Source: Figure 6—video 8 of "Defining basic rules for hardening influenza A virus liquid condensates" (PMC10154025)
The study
The authors change temperature, the concentration of inclusion components, or the interactions between viral ribonucleoproteins (vRNPs), and test how each affects the physical properties of the viral inclusions formed in infected cells.

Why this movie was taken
It is one of a set of fluorescence loss after photoactivation experiments comparing vehicle (DMSO) with nucleozin, a drug that binds the viral nucleoprotein NP. This is the nucleozin condition. A live A549 cell (human lung line) infected with PR8 virus carries mCherry-NP (red, marks inclusions) and photoactivatable GFP-NP (green once activated by 405 nm light); NP stands in for vRNPs. Single panel, merged channels. The yellow circle is presumably the region targeted for activation. Imaged after 12 h of infection, 1 frame per second; the printed clock runs from 00:00:00 to 00:02:06 (about 2 min). The printed 50 µm bar looks too large for a cell and may be uncalibrated.

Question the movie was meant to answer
After activation in one region, what happens over time to the green signal there and elsewhere in the cell?

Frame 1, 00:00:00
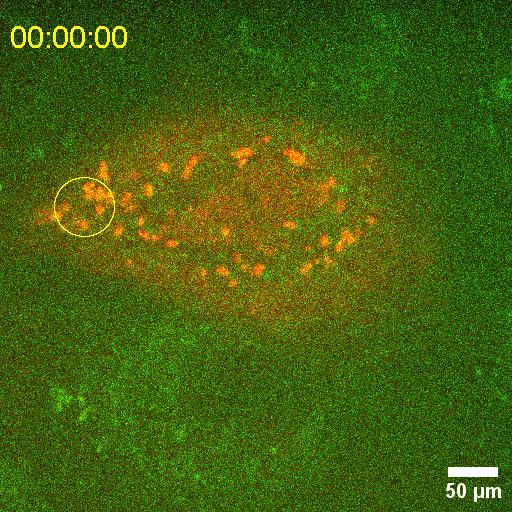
The infected A549 cell has packed its viral genomes into cytosolic inclusions. At 12 h, vRNPs (RNA segments coated with NP, each carrying a polymerase) have been made in the nucleus and exported. From other work, they gather with Rab11a membranes near endoplasmic reticulum exit sites and form inclusions that behave like liquids: they fuse, split and exchange material (PMC6456594), probably helping the eight different segments meet before assembly at the plasma membrane. Nucleozin bridges NP molecules and drives them into large aggregates (PMC4939526), so it is expected to stiffen these inclusions and trap vRNPs inside.

Here mCherry-NP marks dozens of separate inclusions ringing a central oval of weaker, diffuse NP, most likely the nucleus. Many are irregular or elongated rather than round, which would fit stiffened material or clusters that failed to round up, although one frame without a DMSO cell cannot show that. Several inclusions sit in the target region at one tapered end of the cell. Photoactivatable GFP-NP has not been switched on: its channel shows a noisy haze that extends beyond the cell, with only a weak excess on the inclusions everywhere, probably mCherry leak or the dim unactivated form. That excess is the baseline any later gain must beat.

Activation will tag only the NP in that region. Mobile vRNPs should drain away and label distant inclusions; trapped ones should stay put.

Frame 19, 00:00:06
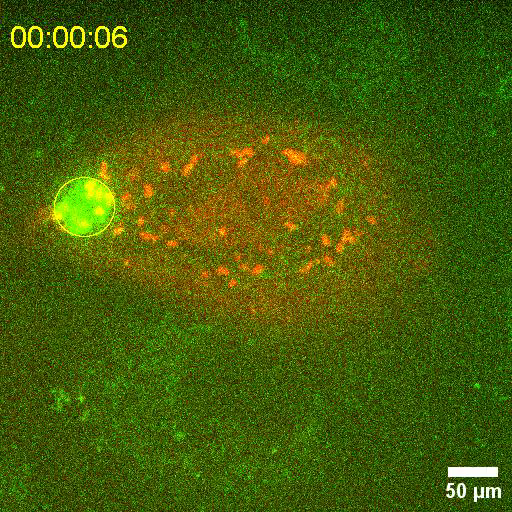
The 405 nm pulse has now switched on GFP-NP in the targeted end of the cell, between 5 and 6 s, giving the NP there a time stamp. This jump is photochemistry, not NP moving in or being made. The activated signal coincides with the mCherry-NP inclusions but also fills the cytosol between them, so the region holds two NP pools: one condensed in inclusions and one dispersed, probably free NP or vRNPs outside inclusions. Their relative sizes can't be judged while the signal looks near saturation.

A faint halo of activated NP lies just outside the target, which could be dispersed NP already diffusing out or stray activating light. Distant inclusions show no clear gain, so they serve as untagged acceptors.

Before the pulse, inclusions largely held their positions and shapes for 5 s, compatible with stiffening by nucleozin but too brief to establish it. Dispersed NP should leave first; what remains on the inclusions will report trapping.

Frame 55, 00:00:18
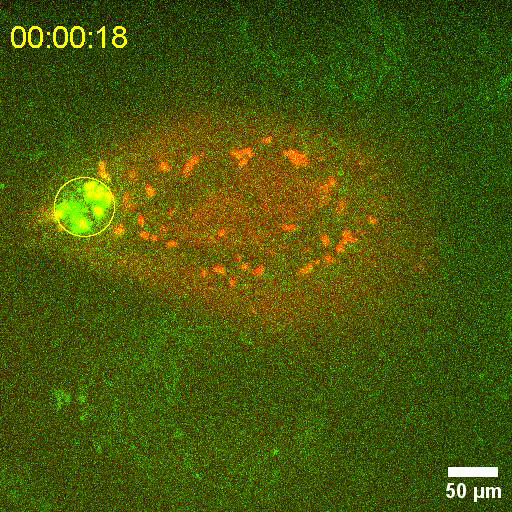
Dispersed NP is starting to drain out of the activated region into the adjoining cytosol while the inclusions hold on to theirs, so the two pools are separating. Between 6 and 18 s the activated signal between inclusions falls by roughly a third, fastest in the first few seconds, and dark gaps open. It stays strong on the mCherry-NP inclusions and in some broader patches around them, which could be out-of-focus inclusions or slower NP. Much of the inclusion signal is clipped at the display maximum, so some loss from them could be hidden.

The escaping NP can be seen. The halo in the cytosol just outside the target persists at about three times its level before the pulse, and the next zone of cytosol toward the nucleus brightens slightly. Bleaching alone cannot brighten those places, so NP is moving out.

The two inclusions bordering the target, one at each cell margin, have begun to take on activated NP: their excess over the surrounding cytosol has grown by about half since before the pulse, with no matching rise in mCherry-NP. This increase built up over seconds after the pulse, as capture of arriving NP would. Distant inclusions show no clear gain.

Most inclusions keep their places. One elongated inclusion near the nucleus now appears as separate pieces, either a split or neighbours shifting apart. Retention inside the target fits nucleozin trapping, but needs the DMSO comparison.

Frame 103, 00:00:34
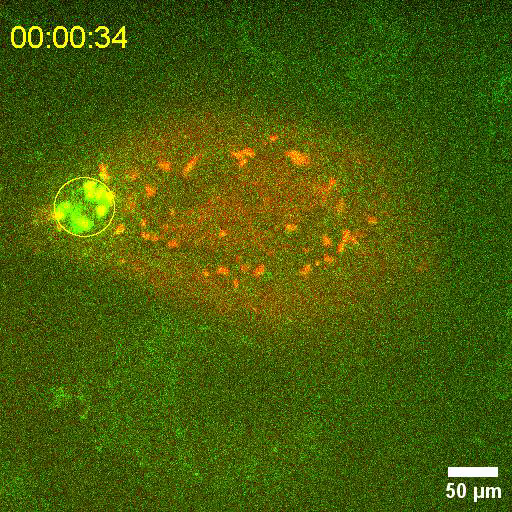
The activated region is still losing dispersed NP, now more slowly, and what remains is increasingly the condensed pool. From 18 to 34 s the signal between inclusions drops by about another quarter, at less than half the earlier rate, while the mCherry-NP inclusions stay strongly labelled and in nearly the same arrangement. More than half of the signal between inclusions is still there, so the dispersed pool has not simply emptied. Freely diffusing NP should clear so small a region within seconds; the slower part is probably NP in larger complexes, NP resupplied by the inclusions, or blur from out-of-focus inclusions. Bleaching may contribute.

The inclusions bordering the region keep gaining activated NP. Their excess over the nearby cytosol is now about twice its level before the pulse, while their mCherry-NP signal is steady. With the halo of tagged NP still around them, they probably captured NP that escaped the target. Inclusions between the target and the nucleus rise slightly at most, so any delivery there is marginal so far.

Inclusions make only small shifts and shape changes, with no clear fusion. The drug-treated inclusions therefore hold most of their visible tag without being sealed off from NP in the cytosol.

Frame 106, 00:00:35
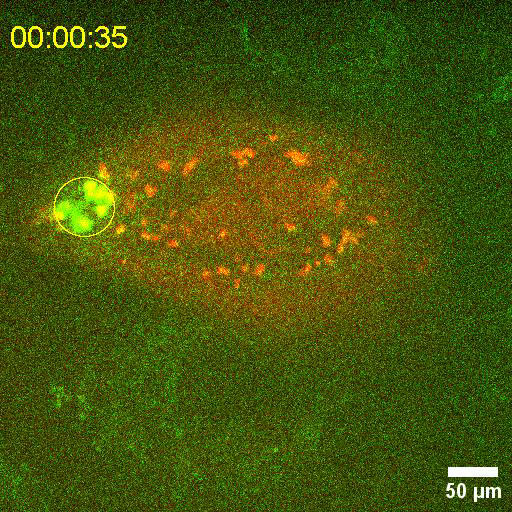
The infected cell did not visibly reorganise in this one second. Activated NP stays concentrated on the same mCherry-NP inclusions in the target and in the broader patches around them. No inclusion clearly moves, fuses or splits, as expected if the remaining NP leaves over tens of seconds or longer.

Around and over the nucleus, the balance swings back toward mCherry-NP all at once. Condensates scattered across a cell would not release captured NP together within a second, and the activated channel dims by the same amount outside the cell, so this is a whole-field fluctuation and says nothing about NP. Single frames are therefore a poor guide to transfer; each inclusion has to be compared with its own surroundings.

By that comparison nothing was lost in this second: the inclusions bordering the target still carry about twice the excess they had before the pulse. The distant inclusions remain close to their starting level, so transfer is visible so far only next to the target.

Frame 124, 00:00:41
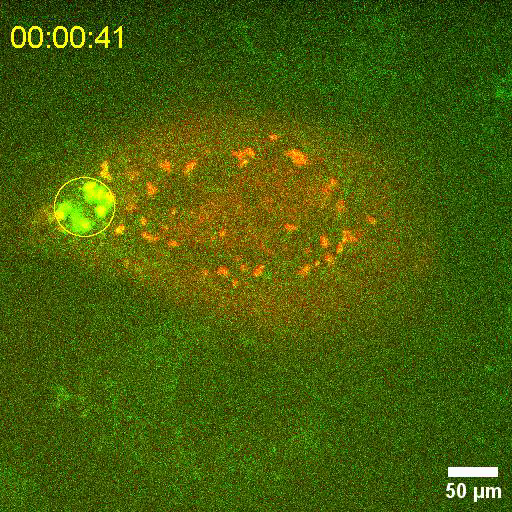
The inclusions in the activated region are still holding their tagged NP, and little leaves over these 6 s. The activated patches between and around them dim slightly at most, and the mCherry-NP inclusions keep nearly the same layout. That fits slow loss from inclusions or large complexes, although clipped signal could hide a small change.

The inclusions bordering the target flicker from second to second, and the sharp brightening at 41 s is shared by the whole field, so it is not a burst of uptake. Averaged over these seconds, however, both keep about twice the activated excess they had before the pulse, with unchanged mCherry-NP. That slow, lasting gain does look like capture. Inclusions between the target and the nucleus have begun to edge above their starting level too.

A small, weak inclusion near the opposite cell margin dips almost out of view and returns by 41 s, so it drifted through focus and did not dissolve. No fusion is evident. The inclusions are therefore not frozen: they jiggle and deform slightly while their NP exchanges slowly.

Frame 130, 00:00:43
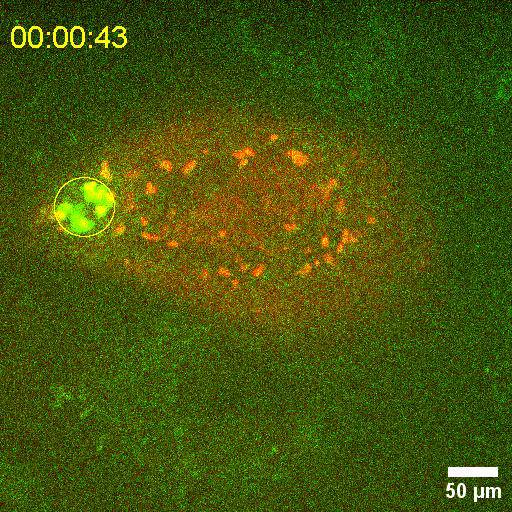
The infected cell keeps the same arrangement over these 2 s: tagged NP stays on the mCherry-NP inclusions and surrounding patches in the target, with no clear further loss. NP still held there leaves too slowly to register in so short a time.

The two inclusions bordering the target swing back toward mCherry-NP, and distant inclusions, the diffuse NP over the nucleus and the area outside the cell swing with them, so this is the whole-field fluctuation again and not release. Both bordering inclusions still carry clearly more activated NP than distant ones. Their excess grew over the tens of seconds after the pulse and was not set by it, so they probably captured NP that left the target, beyond any tagged by stray light.

Two neighbouring inclusion pieces beside the nucleus now look more continuous, but they were already nearly touching and do not round up, so this is not evidence of fusion.

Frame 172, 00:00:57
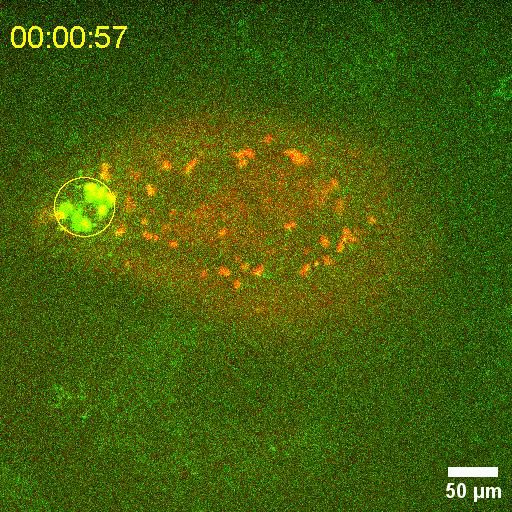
The activated region keeps losing tagged NP slowly, and the loss comes mainly from between and around the inclusions. From 43 to 57 s the signal in the gaps falls by about a quarter, the patches pull in, and the mCherry-NP inclusions stand out more clearly inside them. Slow release of NP from the inclusions or from larger complexes nearby probably explains this, though bleaching could contribute and clipping may still hide loss from the inclusions themselves.

The inclusions bordering the target have stopped gaining and level off at a little under twice their excess before the pulse, as the halo of tagged NP around them thins. Inclusions further along, between the target and the nucleus, now pick up activated NP: averaged over this interval their excess is about 40% above its starting level while mCherry-NP is unchanged. Gain near the target first and farther away later is what delivery by escaping NP would produce. Inclusions beyond the nucleus are at most slightly raised.

Inclusions wobble around nearly fixed positions. The two pieces beside the nucleus alternate between looking joined and separate, so the possible split I noted at 18 s was more likely close neighbours, or one flexing inclusion, near the resolution limit. Such limited mixing still fits nucleozin-stiffened material, but tethering to membranes could also hold inclusions in place.

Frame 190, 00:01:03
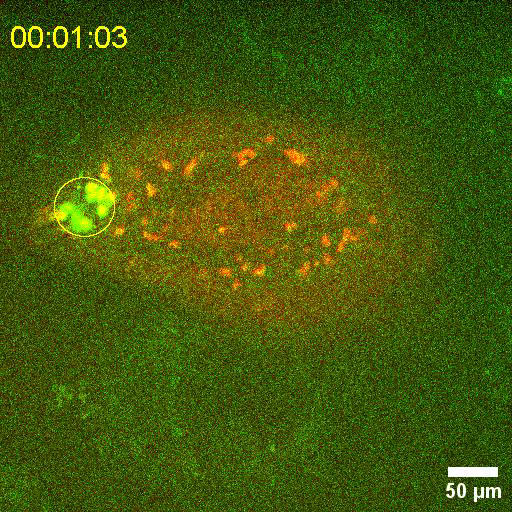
The activated region is still losing NP slowly: over these 6 s the inclusions keep their tagged NP, and only the weak signal between them thins a little. The small mCherry-NP inclusion on the nuclear side of the target now stands apart from the larger cluster above it in the activated signal too, so more of the remaining NP can be assigned to individual inclusions.

Activated NP also persists between the two inclusions on the opposite side of the target, where mCherry-NP is weak. Free NP should have diffused out of so small an area within seconds, so after almost a minute this is probably NP in out-of-focus inclusions or bound in large, slow complexes, with saturation broadening the patch.

Outside the target, the bordering inclusions and those toward the nucleus keep the activated NP they have gained, with no further change large enough to see in 6 s. Inclusions shift and flex slightly in place, and the pieces beside the nucleus again look joined without rounding up, so there is still no sign of fusion.

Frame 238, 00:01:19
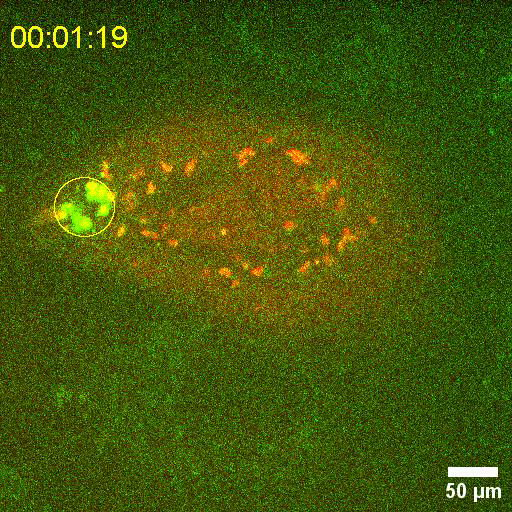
The activated inclusions still hold most of their visible tagged NP more than 70 s after the pulse, while the signal between them falls by about another quarter in 16 s. The patch between the two inclusions opposite the nuclear side persists, dimmer and more ragged, which supports large, slow complexes or out-of-focus inclusions over free NP. Bleaching could explain part of this loss.

The inclusion bordering the target on the nuclear side of the cell's lower margin keeps its size, elongation and place. It brightens in the activated signal near the end, but such second-to-second swings are common in it; its average over the interval is flat, above its level before the pulse. The halo of tagged NP around the target has weakened, which would explain why neighbours no longer gain. Inclusions between the target and the nucleus hold their modest gain.

Within the target, the small separate inclusion broadens slightly by about 72 s without clearly merging with its neighbour. Inclusions can therefore flex in place while their NP exchanges slowly; nucleozin crosslinking would fit, but only the DMSO comparison can assign the cause.

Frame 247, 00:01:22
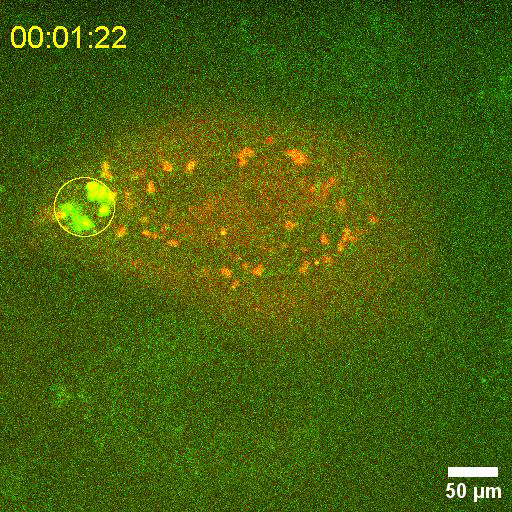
The activated region is unchanged over these 3 s: tagged NP remains on the same mCherry-NP inclusions, and the patches between them change only at their ragged edges. This shows no measurable release, as expected if the remaining NP is tightly held or leaves over tens of seconds or more.

The two inclusions bordering the target shift their balance in different directions while the whole field, including the area outside the cell, brightens in the activated channel. Noise in so few pixels and this common fluctuation are enough to explain both, so neither shift shows NP arriving or leaving. On average both still hold more activated NP than before the pulse, as do the inclusions toward the nucleus.

The faint inclusions just nuclear to the target vary no more than their usual flicker. The small inclusion inside the target stays separate from the larger cluster, with no fusion.

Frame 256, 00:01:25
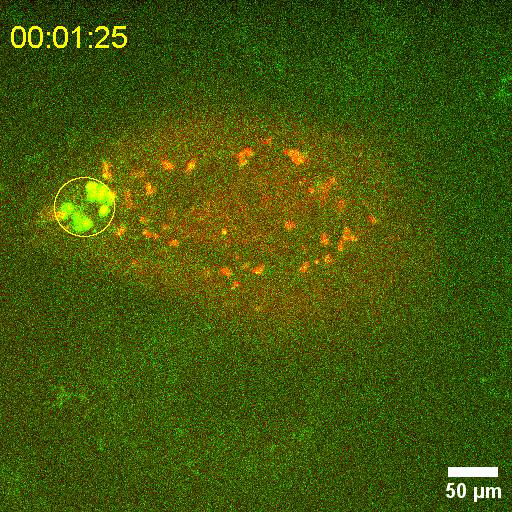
The tagged NP on the side of the target away from the nucleus is organised as two bodies joined by a weakening bridge. Between 82 and 85 s the contact between them narrows and dims slightly, and a weak mCherry-NP core shows in the outer part. The bridge is still clearly activated at 85 s, so the bodies have not come apart. Two inclusions, with out-of-focus material or slow complexes between them, would explain this; one inclusion stretched between two lobes is also possible. Both bodies stay strongly activated, so the thinning bridge does not imply rapid NP release from them.

The faint inclusions just nuclear to the target and the lower-margin neighbour change no more than their usual flicker. The activated NP gained earlier by bordering inclusions and by those toward the nucleus stays in place, with no further change over so short a time. Detectable exchange remains slow.

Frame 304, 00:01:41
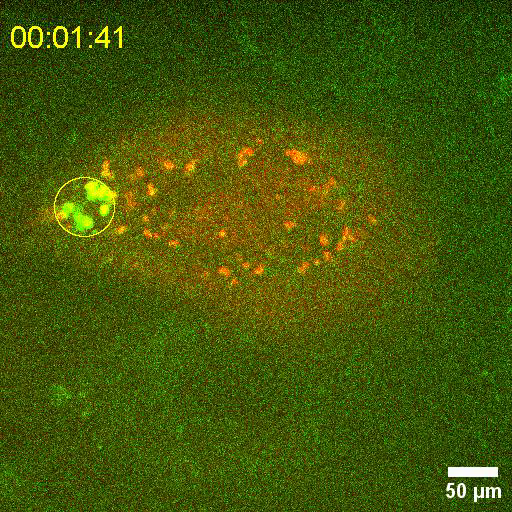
The activated region keeps clearing between its inclusions: 95 s after the pulse, the target inclusions hold most of their visible tagged NP, while the signal in the gaps has dropped by another third since 85 s. The lower activated patch narrows and its mCherry-NP core stands out more, as expected if loosely held NP around the inclusion leaves before NP inside it. Bleaching or focus could contribute.

The bridge between the two bodies away from the nucleus flickers in strength but does not break, which argues against fission. Slow complexes or an out-of-focus inclusion could supply it.

Outside the target, one small inclusion on the upper side of the nucleus moves about its own width between roughly 85 and 90 s, toward a larger three-part cluster, without joining it. Most others stay put, so inclusions are not all locked in place; this one may be pulled by the membrane it rides on. Inclusions near the target, and those between it and the nucleus, keep their raised activated NP. The nearer-nuclear ones are about 50 to 90% above their starting excess, although tagged NP in the cytosol around them is no longer increasing. With no clear fusion, the inclusions exchange NP slowly with the cytosol and hold most of it, consistent with nucleozin trapping.

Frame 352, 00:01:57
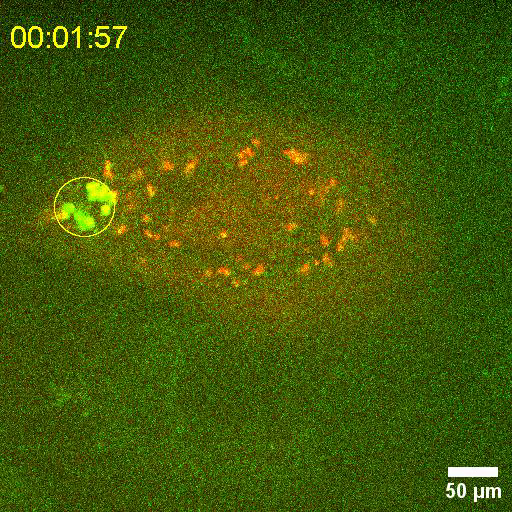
The target inclusions are still holding most of their visible tagged NP about 110 s after the pulse, while the looser signal around them has thinned to a small fraction of its starting level. The weak haze around the bridge between the two bodies away from the nucleus has largely cleared, leaving a narrow contact, and the mCherry-NP core of the outer body stands out more. Slow release of NP from the inclusion surroundings would explain this, but bleaching or a slight focus change could too. The persisting contact still argues against a completed split.

The small inclusion inside the target becomes smaller and slightly more elongated and remains separate from the larger cluster. It does not round up as a relaxing droplet would, although turning or focal drift could produce the change at this resolution.

The faint inclusions just nuclear to the target dim, probably through focal drift. The inclusions that gained tagged NP earlier keep it, both next to the target and toward the nucleus, even as tagged NP in the cytosol around the target declines. Captured NP therefore seems to be released slowly too, consistent with nucleozin trapping but not proof without DMSO.

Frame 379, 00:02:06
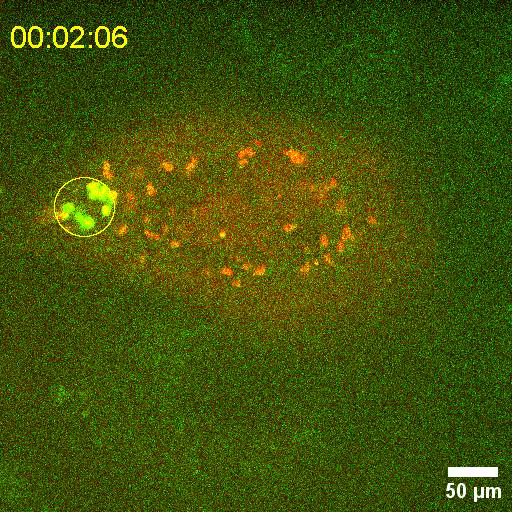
Two minutes after the pulse, the target inclusions still hold much of their visible tagged NP, and little tagged NP remains between them. Over these 9 s the activated signal beside the mCherry-NP cores thins slightly, and the contact between the two bodies away from the nucleus weakens, as slow release or bleaching would produce. The small inclusion inside the target becomes slightly more elongated without joining the cluster.

A compact inclusion over the nucleus looks more activated now. Averaged over seconds, its excess stays above its level before the pulse, so it may be part of the modest gain seen in other inclusions outside the target; a slight focus improvement could add to it. Inclusions between the target and the nucleus keep a larger gain, and the most distant ones a small one that slow activation by the imaging light could also give.

Across the movie, dispersed NP left gradually, over about a minute, spread through the neighbouring cytosol and was partly taken up by nearby inclusions, while most visible inclusion-associated NP stayed local, with no clear fusion. That fits nucleozin slowing but not abolishing exchange; assigning the cause requires DMSO cells and bleaching-corrected intensities.

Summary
Influenza-infected cells gather NP-coated viral genomes (vRNPs) into cytosolic inclusions. From other work, these are normally liquid-like (PMC6456594), and nucleozin bridges NP into aggregates (PMC4939526). This drug-treated cell started with many separate, often irregular mCherry-NP inclusions around the probable nucleus. Between 5 and 6 s, activation tagged NP at one tapered end of the cell, both in inclusions and in the cytosol between them.

The dispersed NP fell quickly for a few seconds, then gradually: a little over half of the signal between inclusions remained at 34 s, about a quarter at 1:19 and about 15% at 2:06. Meanwhile a halo of tagged NP filled the cytosol beside the target and then faded. Target inclusions kept much of their visible tag. Inclusions outside gained some: those bordering the target about doubled their activated excess by 30 to 40 s, and those toward the nucleus rose later and less, by roughly half or more.

Most inclusions wobbled and flexed near fixed positions, with no clear fusion or fission; one small inclusion moved about its own width. A mobile NP pool feeding slowly exchanging condensates explains this best. Nucleozin trapping fits, although membrane tethering could also hold inclusions in place.

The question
The movie answers it for this cell. In the target, total activated signal falls to about half of its first level after two minutes, a figure distorted by clipping at the display maximum. The loss is mainly from between the inclusions, and what remains sits on mCherry-NP inclusions and the patches around them. Elsewhere, tagged NP appears first in the adjoining cytosol, then on bordering inclusions, then on inclusions closer to the nucleus, with no matching rise in mCherry-NP. This order and its weakening with distance support transfer. It shows only after averaging, because the whole field flickers from second to second. The small gain in the farthest inclusions could also be slow activation by the imaging light. In the paper's DMSO movie, the target loses nearly nine tenths of its activated signal in the same two minutes and bordering inclusions gain and then lose it again. That contrast fits nucleozin slowing release, but it is one cell each, with clipped display and no bleaching correction.

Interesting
1. The cluster at the nuclear edge of the target keeps a strongly activated part beside a less activated part at 2:06. It straddles the edge of the activated region. If it is one inclusion, its NP mixes poorly inside. Confidence is low, because these may be touching neighbours. Activating half of a single inclusion, with and without nucleozin, would test this.

2. The signal between inclusions takes about a minute to decay, too slow for free NP leaving so small a region. It could be large vRNP complexes, NP continually released by the inclusions, or blur from inclusions out of focus. The slowness is clear, but its cause is not. Unsaturated z-stacks with viral RNA labelling would help.

3. Inclusions outside the target gain tagged NP although target inclusions release little that is visible. Aggregated NP may still bind new molecules at its surface while letting few go, or the incoming NP may be a free pool that nucleozin did not capture. I am fairly sure of the gain near the target and unsure of its cause. Comparing where captured NP sits, at the rim or throughout, in large inclusions with DMSO or nucleozin would separate these.

